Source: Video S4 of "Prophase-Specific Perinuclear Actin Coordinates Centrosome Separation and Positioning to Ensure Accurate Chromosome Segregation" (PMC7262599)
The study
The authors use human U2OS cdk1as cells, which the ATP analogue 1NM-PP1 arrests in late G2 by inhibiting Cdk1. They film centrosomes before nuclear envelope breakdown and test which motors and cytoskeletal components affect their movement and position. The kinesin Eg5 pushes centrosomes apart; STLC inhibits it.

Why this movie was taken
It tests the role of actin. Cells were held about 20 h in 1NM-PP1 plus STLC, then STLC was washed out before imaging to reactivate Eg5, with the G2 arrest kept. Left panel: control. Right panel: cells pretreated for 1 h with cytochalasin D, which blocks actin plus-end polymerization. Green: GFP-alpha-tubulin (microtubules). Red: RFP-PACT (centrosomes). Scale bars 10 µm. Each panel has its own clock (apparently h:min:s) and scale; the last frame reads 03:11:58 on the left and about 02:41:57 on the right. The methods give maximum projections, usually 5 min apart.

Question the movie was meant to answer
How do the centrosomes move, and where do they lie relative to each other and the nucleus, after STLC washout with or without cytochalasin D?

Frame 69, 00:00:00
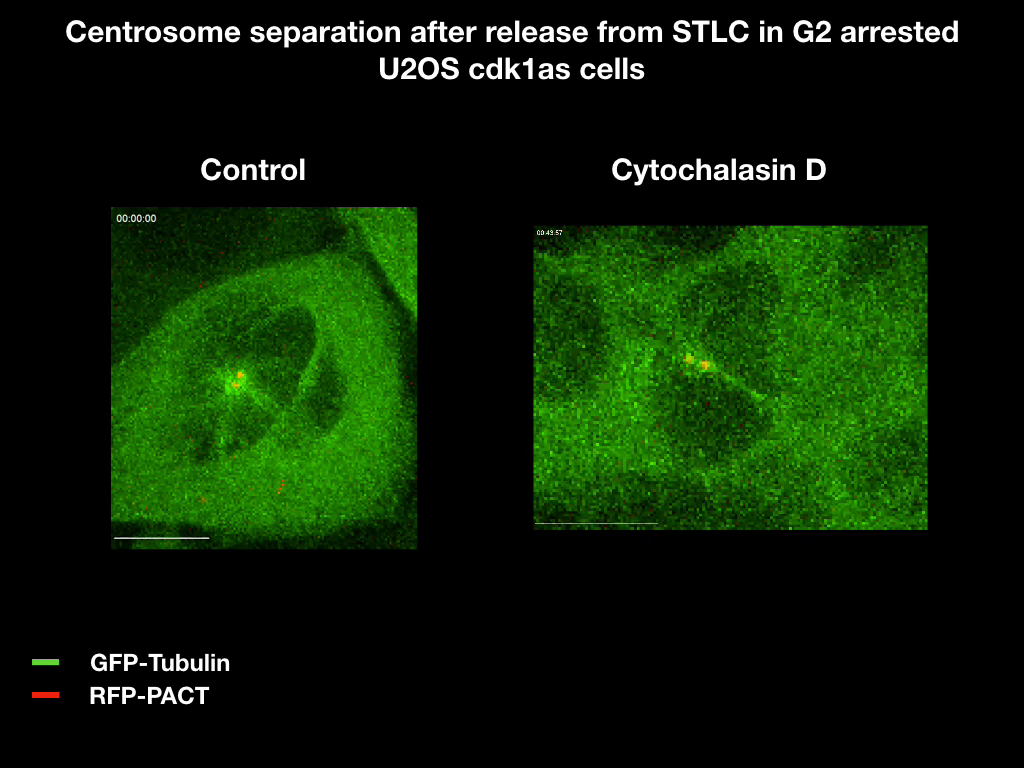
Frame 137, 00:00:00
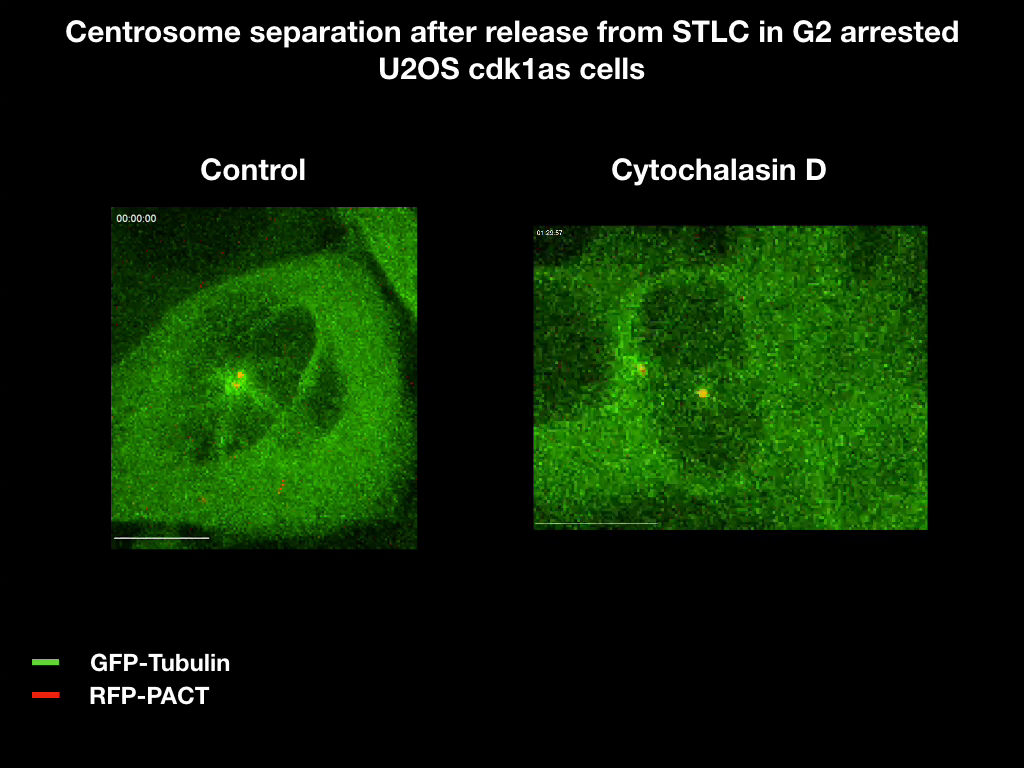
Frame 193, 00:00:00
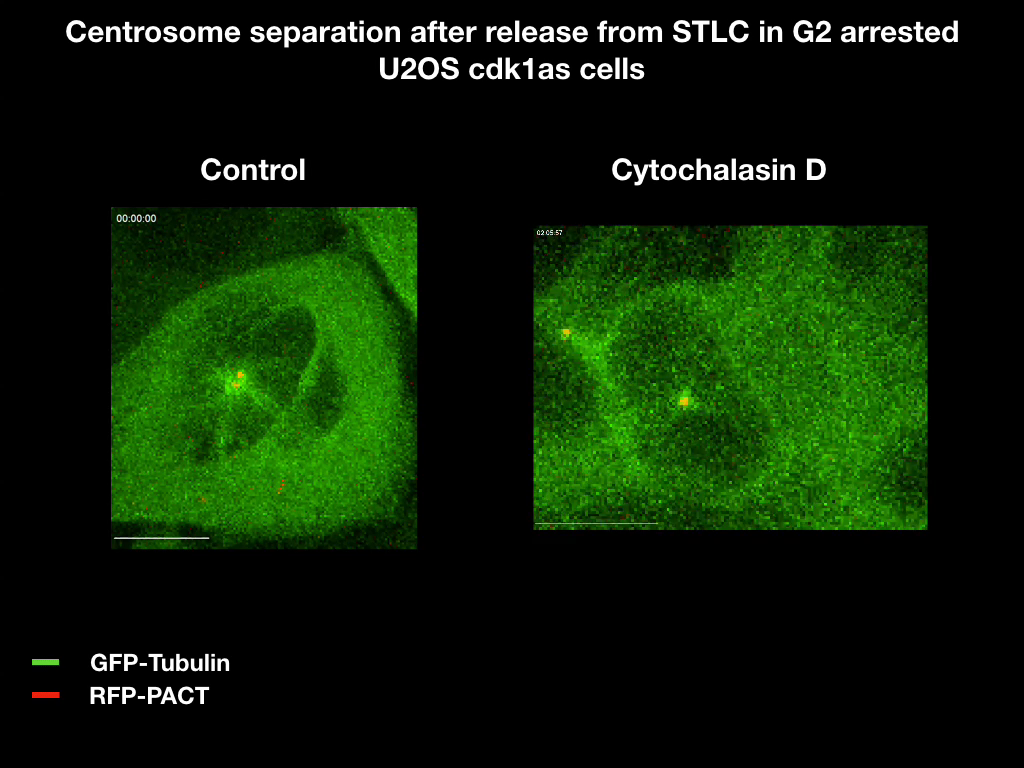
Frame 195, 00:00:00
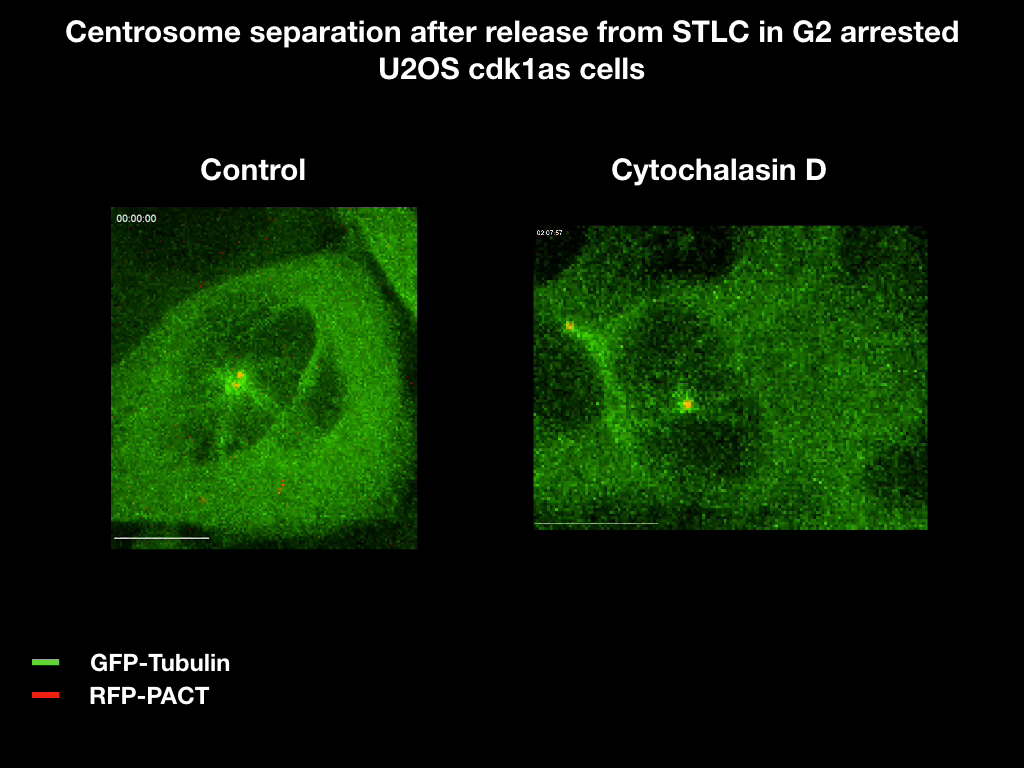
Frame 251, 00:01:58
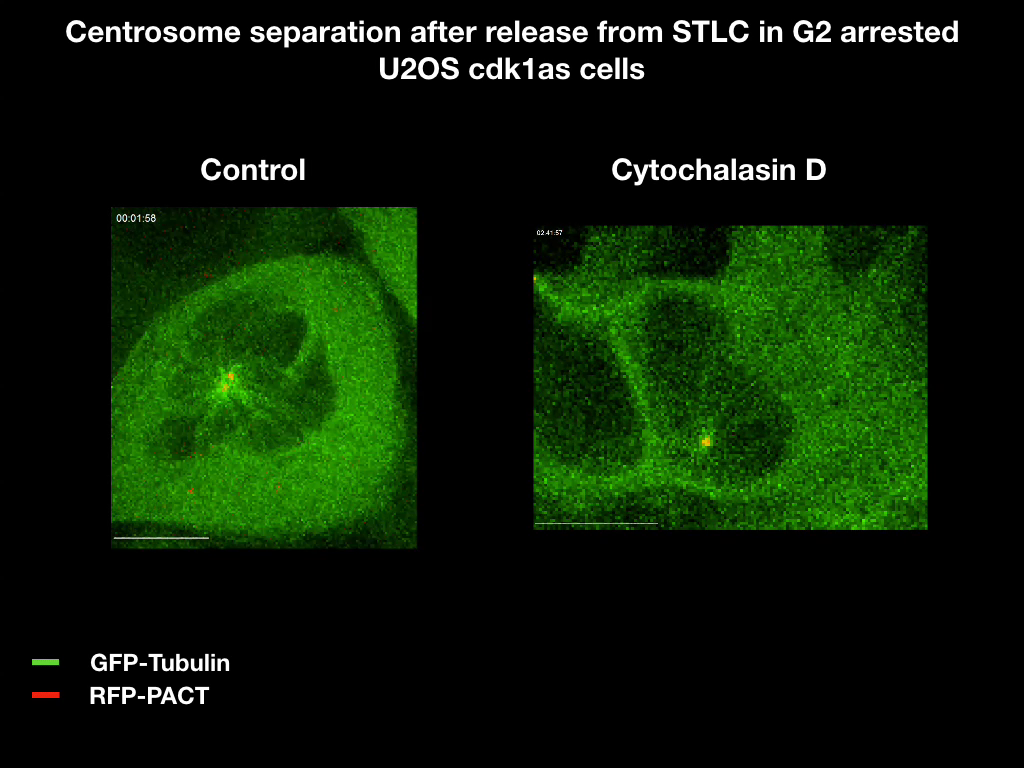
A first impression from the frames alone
The nuclear cleft relaxes as the centrosomes make their first fast separation, in both conditions. Seen: the unseparated control pair sits where several clefts between nuclear lobes converge. A groove running from the pair is present at about 36-48 min. By 58-68 min, as the foci part, the main nucleus is a smooth oval. In the cytochalasin cell the bundle-filled cleft is lost at about 52-54 min, within its 44-60 min burst. The notes treat cleft and bundle as a pair, but not the shared timing with separation onset across conditions. Inference: one shared aster may concentrate inward microtubule force on a single envelope patch and fold the nucleus, and splitting the aster spreads that load. Alternatively, a relaxing fold may free centrosomes trapped in it, so part of the lag before separation would be release from an envelope pocket rather than Eg5 recovery. Focus change or nuclear rotation could mimic both.

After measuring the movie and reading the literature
Nuclear clefts fade, but not at separation onset
By eye, 4 of 5 filmed washout cells have a rounder nucleus after the centrosomes begin to part than before, but the two cells measured here show opposite orders and clefts also change without separation, so a shared link to separation onset is not established.

The decisive tests are absent: no envelope marker, no 3D series and no washout-matched cell kept in STLC. The onset-order test that could be run came out in opposite directions in the 2 cells measured.

Seen: late-G2 nuclei are clefted beside the unseparated pair in both panels, and later rounder, as the first reader said. In the cytochalasin cell the tubulin-filled groove disappears at 52-54 min, inside the separation burst. But tracking both foci and measuring how split the two nuclear lobes are shows that the groove first deepens while separation starts: barrier 0.39 at 38 min to 0.97 at 52 min, spacing 0.8 to 3.1 um. It then falls to about 0.35 and returns to as much as 0.86 at 128-150 min, around one centrosome with the other over 11 um away. In the control the barrier is already 0.24-0.36 at 46-56 min, before spacing passes 2 um at 58 min; an earlier cleft was lost within 6 min with no separation.

Evidence against my scepticism: by eye 4 of 5 washout cells (both main cells, both mmc3 cells) are rounder after early separation than before. mmc3 right and left round up as their pairs part; mmc3 right's score drops as spacing passes 2.6 um, though that score is aster-contaminated and later returns. The exception, mmc9 right, keeps a notch. A loose temporal association therefore survives, as does a version in which folds relax only beyond about 3 um in some cells.

Evidence for looseness: mmc2 left loses a cleft, then gains a deep one with centrosomes far apart. In mmc7, with STLC present, clefting rises as the foci meet and falls without Eg5 reactivation, but the smoothing is incomplete, the score rises again, and its foci sometimes drift to 3-4 um. It is one cell, with STLC added after separation, so only an imperfect version of the reader's test.

I favour (about 55%) a nucleus repeatedly indented beside asters and rounding again as it moves and changes focus. That microtubules cause this is inferred. In maximum projections a bundle and a fold look alike, and the control's lower lobe leaves and re-enters the image.

Figure 3J prints the groove; Figures 1 and 5A print others; searched text and supplement do not measure folds. PMC10791920 already describes centrosome-mediated envelope invaginations at G2-M. What is left as new is a timing question these movies cannot settle.

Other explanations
1. One shared aster folds the nucleus and splitting it relaxes the fold, about 20%. For: mmc3 left and right, the drop within the cytochalasin burst, cleft deepening as foci meet in mmc7. Against: the cytochalasin cleft deepens to 3 um spacing and later re-forms around one centrosome; control smoothing comes first; mmc9 right keeps a notch. A threshold version, in which the fold relaxes only beyond about 3 um, is not excluded by the cytochalasin cell or mmc3 right, but the control does not fit it.
2. A relaxing fold frees trapped centrosomes and sets the lag, about 5%. For: control order. Against: cytochalasin separation starts along the groove as it deepens; the control pair did not part after its first cleft went.
3. The line is a microtubule bundle in a maximum projection, about 35% for part of the signal and compatible with any of these. For: thin line coaxial with the pair, lost between two time points; projections. Against: outline notches.
4. Focus, tilt or rotation, about 40% for the control and compatible. For: its lower lobe leaves and re-enters at 40-52 min.
5. Cytochalasin softening: untestable with 1 cell; untreated cells are clefted too.

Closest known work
PMC10791920 (opened, passages) is nearest: it says centrosome-mediated envelope invaginations at the G2-M transition were reported before (Georgatos 1997, Beaudouin 2002, Salina 2002, Turgay 2014), offers centrosomes deforming the nucleus as an alternative hypothesis, and mentions folded nuclei in U2-OS. Same: envelope deformation by centrosomes before breakdown. Differs: no STLC washout and, in passages read, no timing of fold loss against separation. Left as new: only that timing question, unresolved here.
PMC8014196 (opened, passages): review whose reference list includes Georgatos 1997 on microtubule-driven deformation.
PMC2850381 (abstract only): BICD2/dynein tethering, no folds in abstract.
PMC516025 (abstract only): cytoskeletal drugs and nuclear shape in HL-60 cells.
The primary invagination papers were not opened.

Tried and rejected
Automatic linking lost the second control focus after 56 min; replaced by a two-brightest-peaks measure. First stack load ran out of memory; the first right-panel crop cut off its top, corrected in a check. Convex-hull solidity dropped: contours leak into neighbours and the aster. The mmc3 right score saturates and is contaminated by the aster; it returns to 0.9 from frame 362. mmc7 spacings from tubulin peaks are noisy. No statistical test: one cell per condition. The earlier version of this report understated mmc3 left as no cleft; corrected here. Six literature searches found no closer paper; a limited search. My earlier idea that a cleft guides separation along its axis rests on 1 of 5 washout cells and is dropped as the main claim.

